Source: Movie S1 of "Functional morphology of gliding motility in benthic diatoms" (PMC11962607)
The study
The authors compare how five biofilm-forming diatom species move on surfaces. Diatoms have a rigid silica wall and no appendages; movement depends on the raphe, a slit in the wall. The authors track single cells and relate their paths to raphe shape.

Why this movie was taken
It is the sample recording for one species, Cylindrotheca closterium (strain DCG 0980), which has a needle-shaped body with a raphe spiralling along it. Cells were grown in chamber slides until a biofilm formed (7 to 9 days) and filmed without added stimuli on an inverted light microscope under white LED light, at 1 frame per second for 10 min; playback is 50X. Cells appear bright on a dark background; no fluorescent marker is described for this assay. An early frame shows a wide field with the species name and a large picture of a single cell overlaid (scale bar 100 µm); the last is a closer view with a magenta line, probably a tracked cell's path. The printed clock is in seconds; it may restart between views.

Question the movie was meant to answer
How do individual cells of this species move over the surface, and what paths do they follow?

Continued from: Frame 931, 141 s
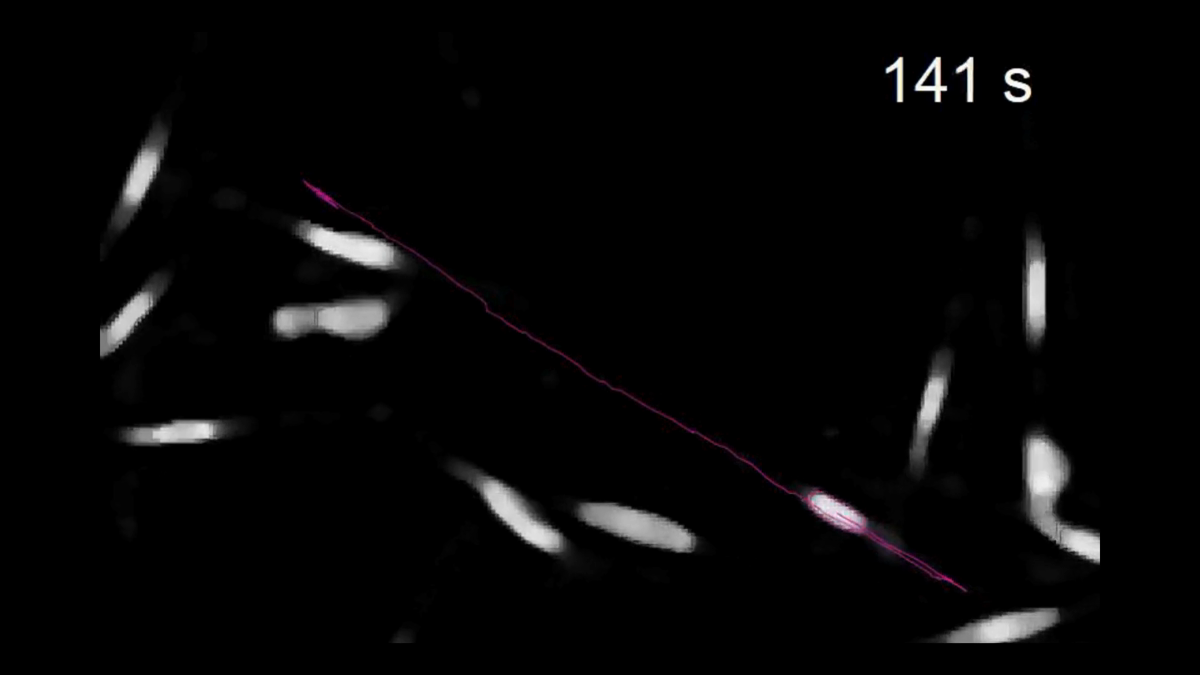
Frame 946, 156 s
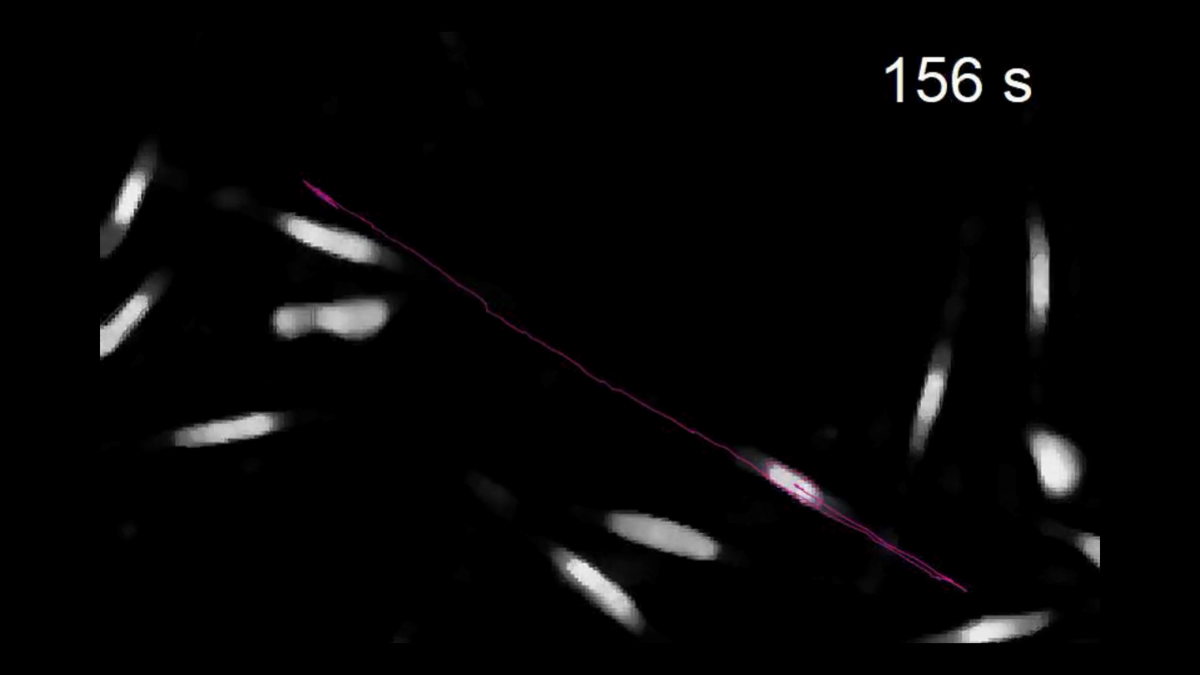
The tracked cell loses its backward traction and stalls, so this return run ends far short of its start. It backs up about three-quarters of a visible body length, mostly by 147 s, and barely moves from 150 to 156 s. Its visible body lies clear of neighbours, so body contact is unnecessary for a stall; oppositely directed raphe traction may balance, or adhesive strands may hold it. Unseen tip contact remains possible.

Meanwhile, the two cells below reverse. They creep back from about 144 s and set off faster after 147 s, though each along its own axis. The narrower one slides away by nearly a visible body length, going from broad to slender between 150 and 156 s while gliding. Rolling can thus plausibly accompany travel, although its neighbour advances about 6 µm without clearly narrowing. The lower-left cell tilts slightly, then glides half a body length, suggesting a pivot about an attachment point.

At the right edge, the knob-ended body separates by 144 s into a rounded body and a departing one, so my "bending" was probably two attached bodies being pulled apart.

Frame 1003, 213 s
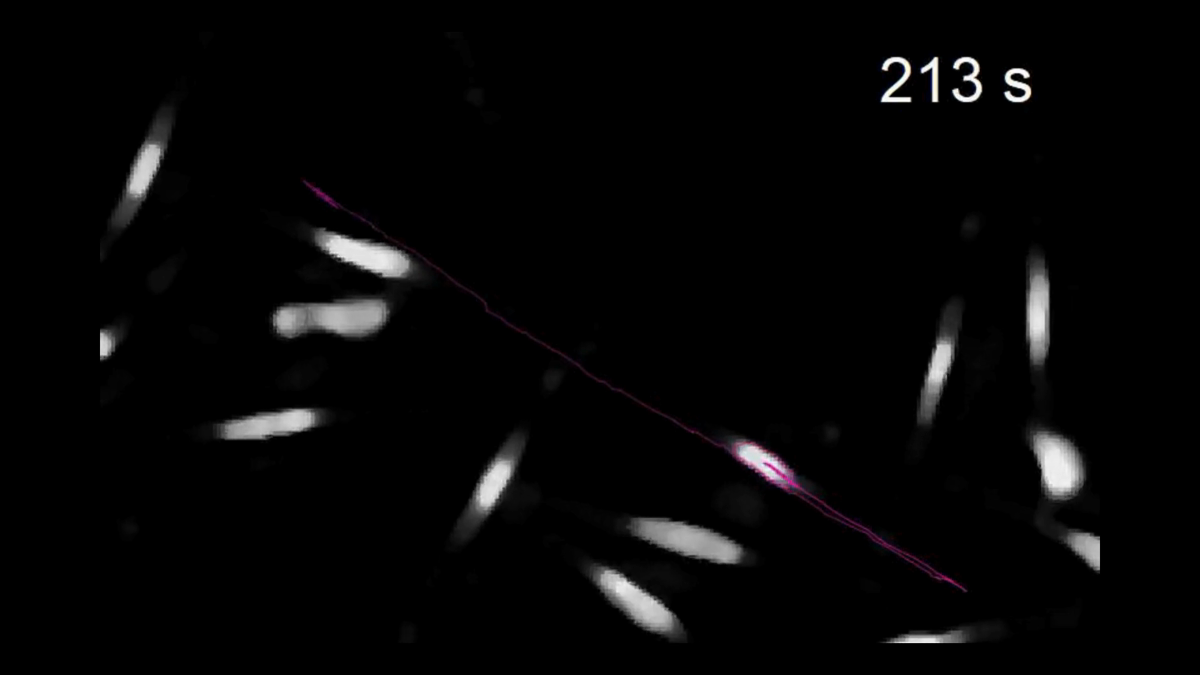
The tracked cell shifts from long runs to local shuttling, as expected if neither raphe direction holds traction for long. It backs up by 165 s, advances by 174 s, retreats until 195 s, advances again by 204 s, then backs up by 213 s. Each leg covers only about a quarter to half of a visible body length and stays on the same line, so the net retreat is roughly half a body length. The stall I described at 156 s was therefore a pause within this switching. The cell's visible body remains clear of neighbours, so contact is not obviously needed, though hidden strands or tips could still oppose it.

Other cells also shuttle. The slender lower cell glides away until about 195 s, then reverses, while the upper-left edge cell had already reversed after 174 s, so no shared cue is evident. A newcomer instead glides in from the lower edge by 174 s and keeps one direction along its axis, slowing gradually without obvious body contact. Shuttling is thus a state of individual cells, not of the whole biofilm.

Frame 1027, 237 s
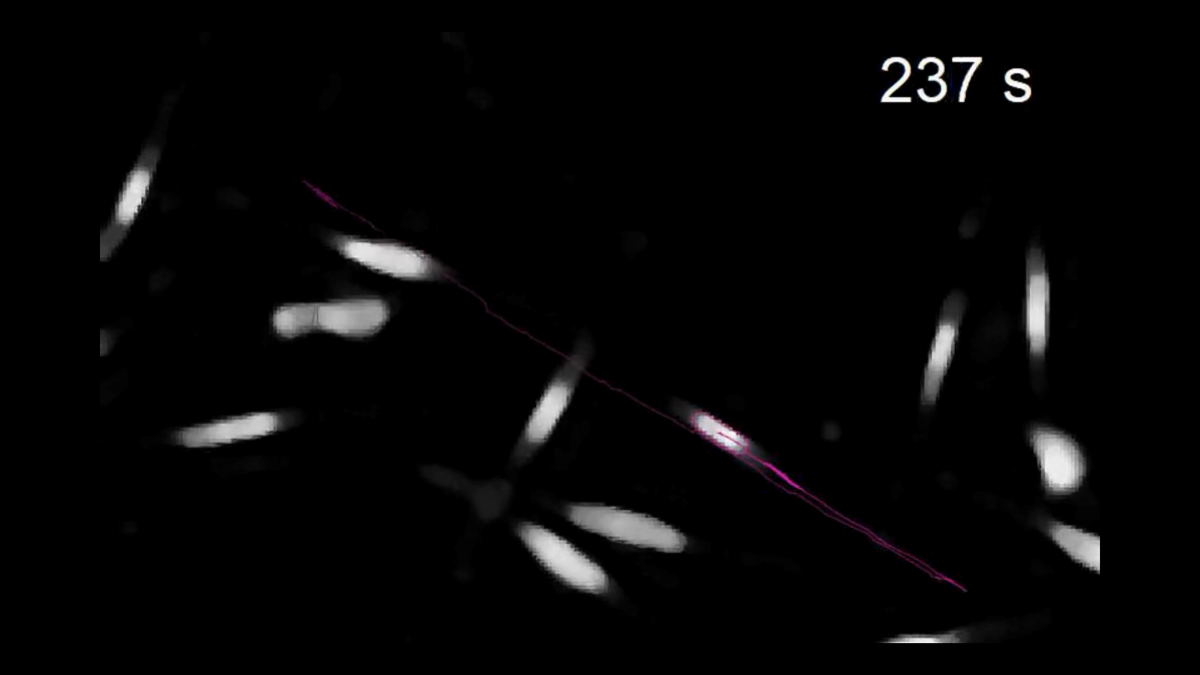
The tracked cell regains backward traction and lengthens one leg of its shuttling, then stalls again. It retreats roughly three-quarters of a visible body length on its old line, fastest from 222 to 228 s, and barely moves afterward. No bright body touches it, so the stop again needs no obvious collision. The lower-left cell instead speeds up after 228 s, which argues against a shared cue.

The newcomer from the lower edge keeps its one direction, gliding over a body length until its front tip crosses the old track. It slows after 228 s, with its rear tip apparently still touching a dim mass and its front nearing a fixed spot. Either contact could add drag. Its faint front looks angled at times, perhaps a flexible tip deflecting, though overlapping material could mimic this.

The two lower cells glide toward that mass, the narrower one continuing its return. A faint arm emerging beyond it by 234 s, in line with the upper one, is probably its thin leading tip passing over, so contacts may extend well beyond the visible bodies.

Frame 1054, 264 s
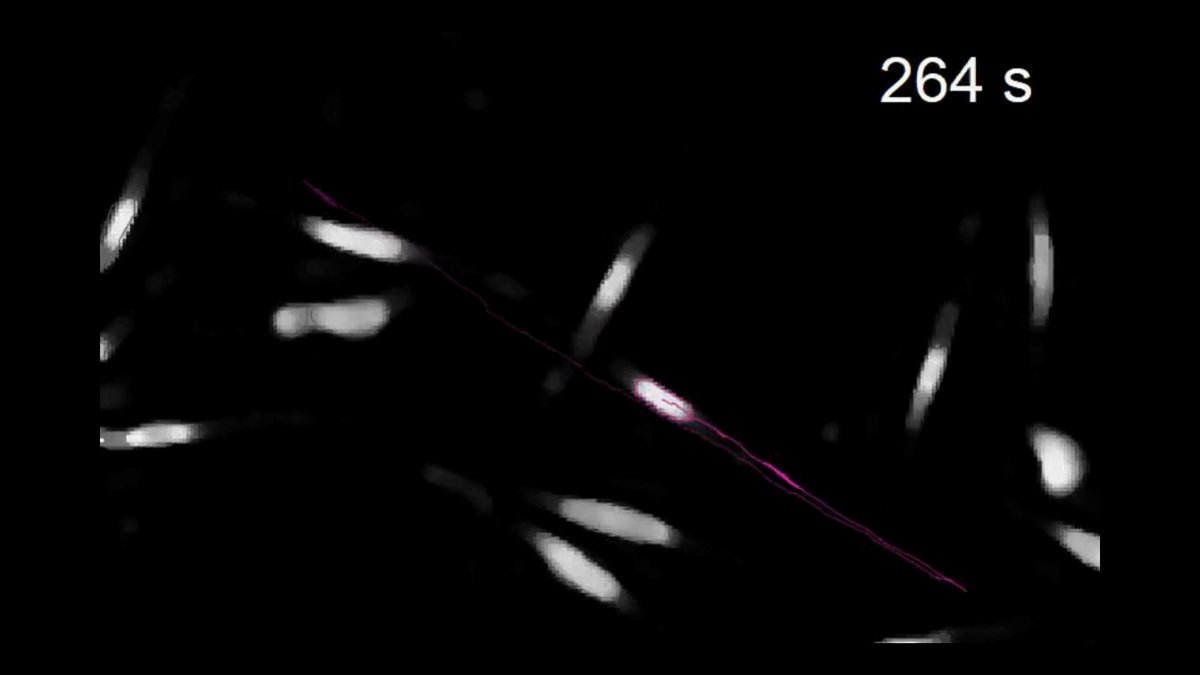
The tracked cell regains backward traction after its stall, again without turning. It retreats about one visible body length along its old line, fastest between 246 and 252 s, then slows. Ahead of it, the newcomer moves about two body lengths across that line, mostly from 240 to 252 s, and nearly stops after 258 s. Their thin tips end up close together, so mutual drag is possible, but no contact is resolved.

The newcomer speeds up while pulling clear of the dim mass, which fits released adhesion. That mass thins into a faint rod by 252 s, so it was probably at least partly overlapping cell tips. The lower of the two cells there edges toward it until 252 s, then reverses by about a quarter body length.

The lower-left cell glides to the edge with only a slight loss of width, too small, and too close to the edge of the view, to be evidence for rolling.

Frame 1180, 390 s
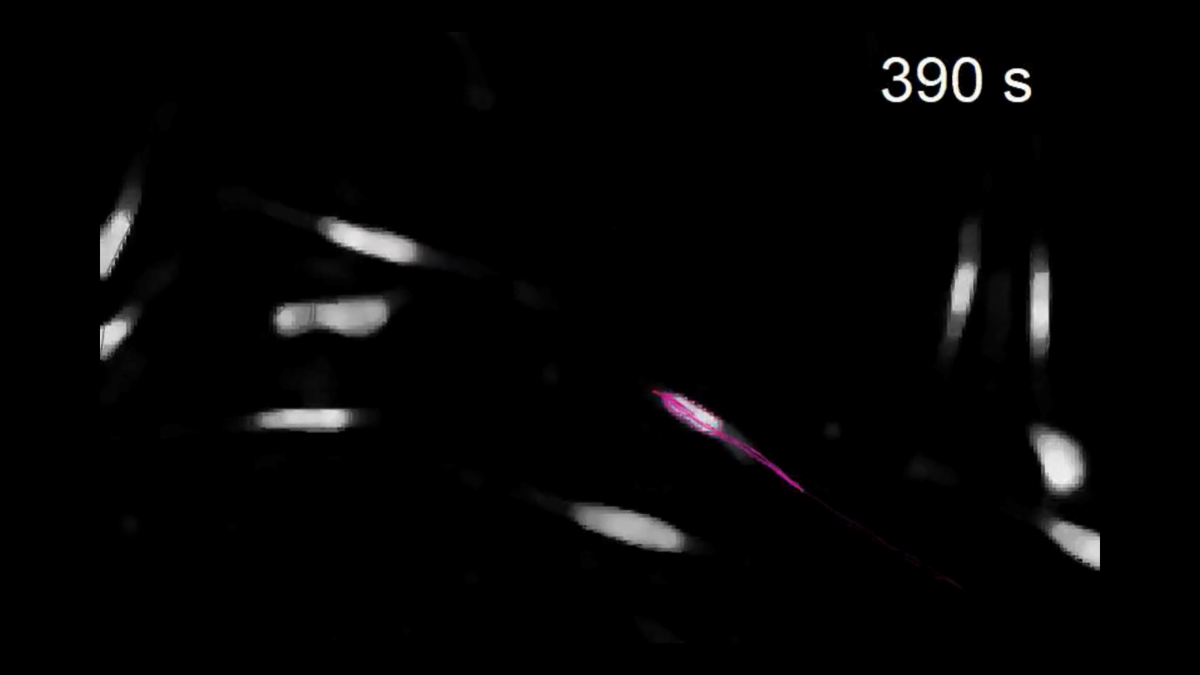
The tracked cell lengthens its shuttling, so neither raphe direction gains lasting traction. It reverses after about 261 s and advances just over two visible body lengths by 306 s, with a stall from about 282 to 294 s from which it resumes in the same direction. It then backs over nearly the same line until about 369 s and advances again about half a body length by 390 s. These legs are several times longer than the earlier short ones, with no bright body visibly touching it at either turn, and no reversal longer than about 6 µm interrupts them. The motor can therefore probably switch without a collision.

The newcomer resumes in its former direction and leaves the view after 306 s, so its slowdown was temporary. The lower of the paired cells speeds out past the lower edge between 348 and 360 s; the wide view at the same clock times shows it gliding on to cross two other cells, so it did not detach. The lower-left cell comes back from the edge, tilting slightly before straightening. The upright cell stays nearly still until 327 s, then glides about a body length while its right-hand neighbour drifts mainly the opposite way, which argues against drift of the whole field.

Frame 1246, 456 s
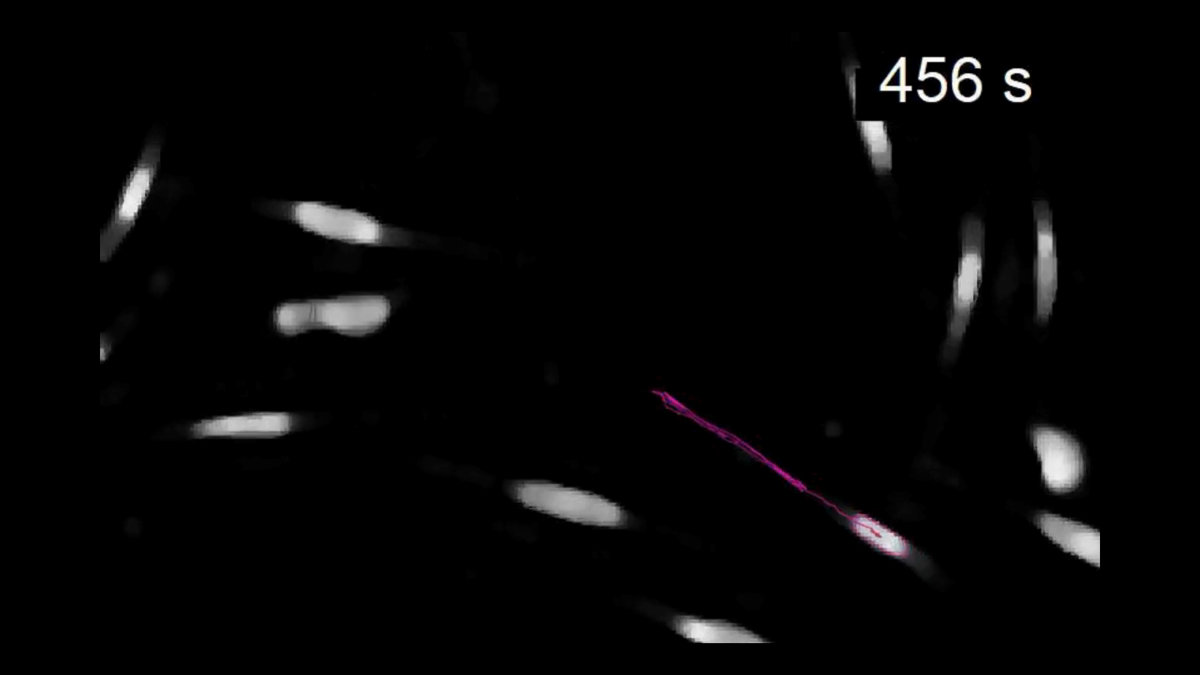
The tracked cell regains lasting forward traction and breaks out of the stretch where it had been shuttling. It advances about three visible body lengths without turning. The run is fastest before 402 s, stalls from about 411 to 423 s, then resumes in the same direction, mainly after 435 s. It passes the point where its 306 s reversal began by more than a body length, so that turning point was not a fixed barrier. It stays close to its first outbound line, consistent with a stiff needle pulled along its axis; mucilage guidance is possible but not needed.

Other cells switch independently. The broad cell below creeps forward, then reverses and backs most of its length. The right-hand upright cell reverses after 423 s and glides back more than half a length. The lower-left cell covers half a length by 402 s, then nearly stops.

Both upright cells look bowed by 456 s. Flexing, or rolling of naturally curved needles, could explain this, as no pulling neighbour is visible.

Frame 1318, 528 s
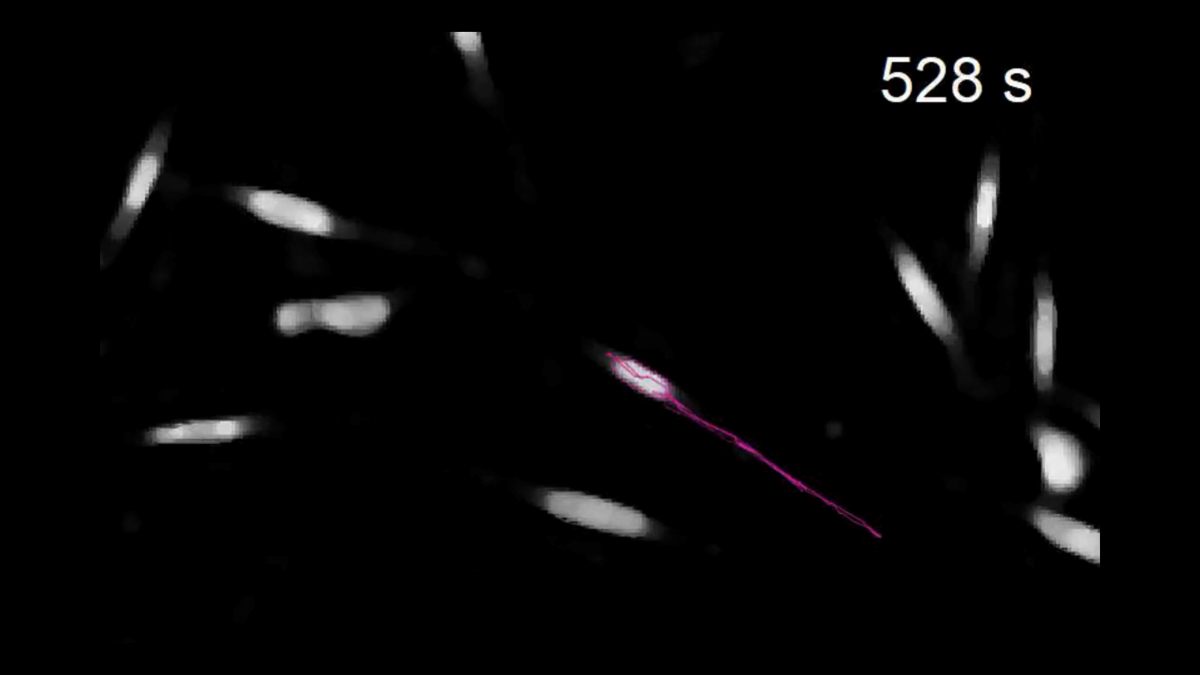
The tracked cell reverses again and loses the ground it had just gained, so its breakout was only one longer leg of the shuttling. It backs about four and a half visible body lengths without turning: quickest until 468 s, nearly still from about 477 to 498 s, then fast again. It stops near 522 s and has already glided forward about half a body length by 528 s. A pause can thus precede either resumed travel or reversal, as expected if opposed raphe traction briefly balances, though adhesive strands could also hold it.

A newcomer enters from the upper right, gliding fastest from about 507 to 516 s. Its faint front tip meets the left upright cell's tip and later looks hooked, perhaps a flexible tip bent against mucilage or another cell; overlapping tips could mimic this. That upright cell glides the opposite way and loses its bowed look, favouring flexing or rolling over a fixed shape seen from one side.

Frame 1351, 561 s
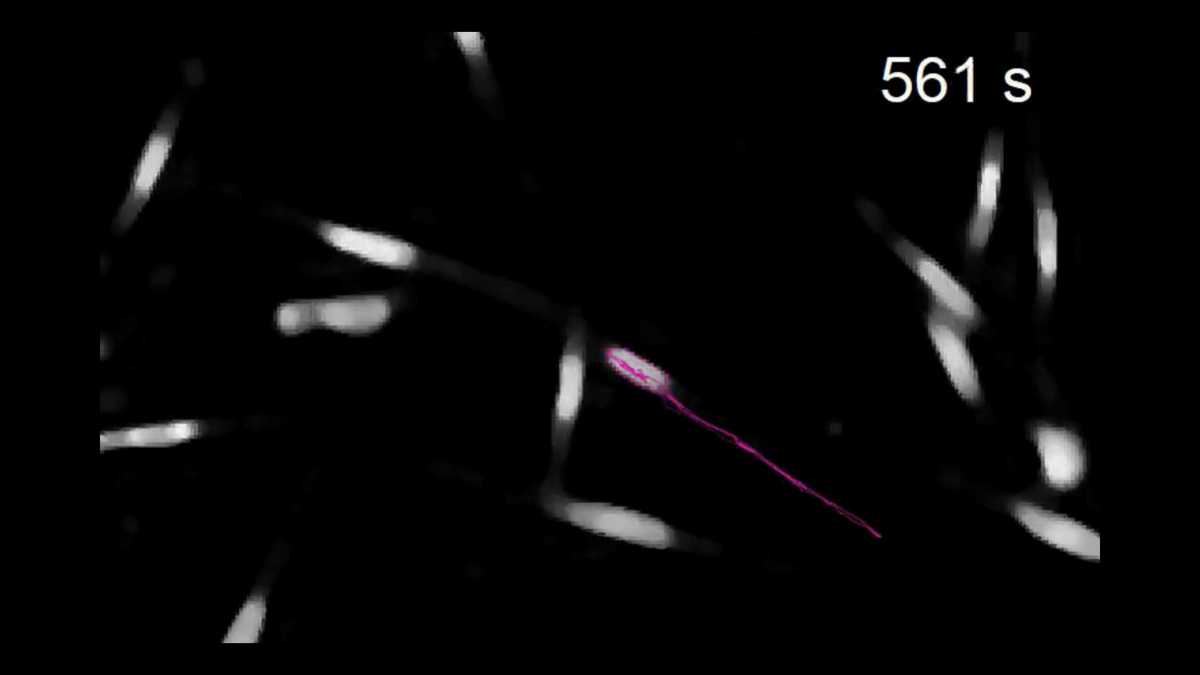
The tracked cell stalls after its long backward run, shifting only slightly, so neither raphe direction gains traction. A newcomer from the upper edge covers about 40 µm between 534 and 546 s, roughly 3.4 µm/s. It slows to less than half that pace once its front meets the tracked cell's end, then crosses after 549 s and speeds up again without regaining its earlier pace. Its axis swings gradually by about 18° between 540 and 561 s, and its heading by about 10°. The turn begins as the tips meet and continues past the crossing, so contact drag or pivoting at the tip could contribute, although a curved path set by the spiral raphe would also fit. The tracked cell is barely displaced, so its adhesion probably withstands the encounter.

The newcomer's front looks hooked at the crossing, straight once past it, and hooked again at the lower broad cell. This makes overlapping tips a better explanation for the hook I described at 528 s, though bending remains possible.

At the right, another cell enters and probably slides across the oblique cell, fastest after 555 s, while that cell keeps gliding the other way. Crossing can therefore slow one cell without holding another.

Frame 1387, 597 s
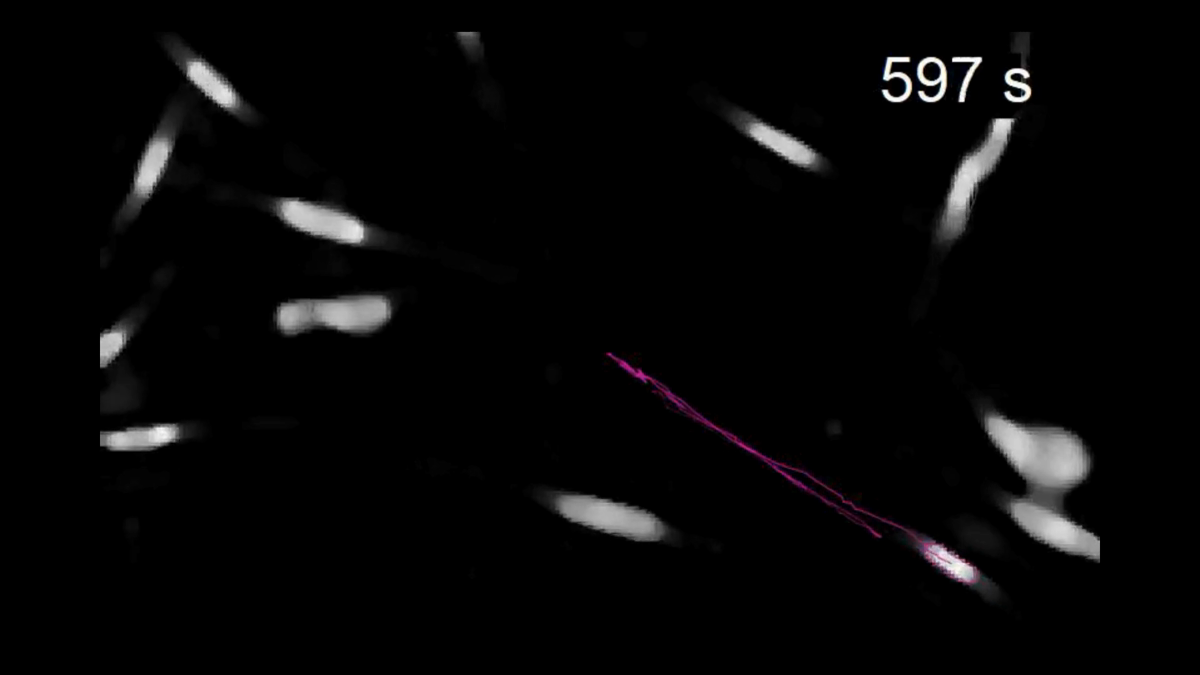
The tracked cell regains forward traction and makes one of its longest runs, about five visible body lengths without turning its body. It creeps until 573 s, surges to 579 s at about 4.4 µm/s, then holds roughly half that pace, as if opposed raphe traction or adhesion gave way. It passes the point where it turned back at 456 s by about a body length, coming close to, but not beyond, the end of its first long run near 120 s. Its path diverges slightly sideways from the old line, by about 2 µm, so a mucilage trail cannot be dictating it strictly; the stiff axis probably keeps it nearly straight.

Contacts again differ. The newcomer slides past the lower broad cell's tip without reversing and leaves by 591 s. The two oblique cells part in opposite directions; the lower one presses against the fixed rounded body and nearly stops by 591 s, perhaps blocked or stuck.

The right upright cell glides into its neighbour, and by 597 s the overlapping pair looks S-shaped. Overlap can thus mimic bending, though it does not explain the earlier bowing of separate cells.

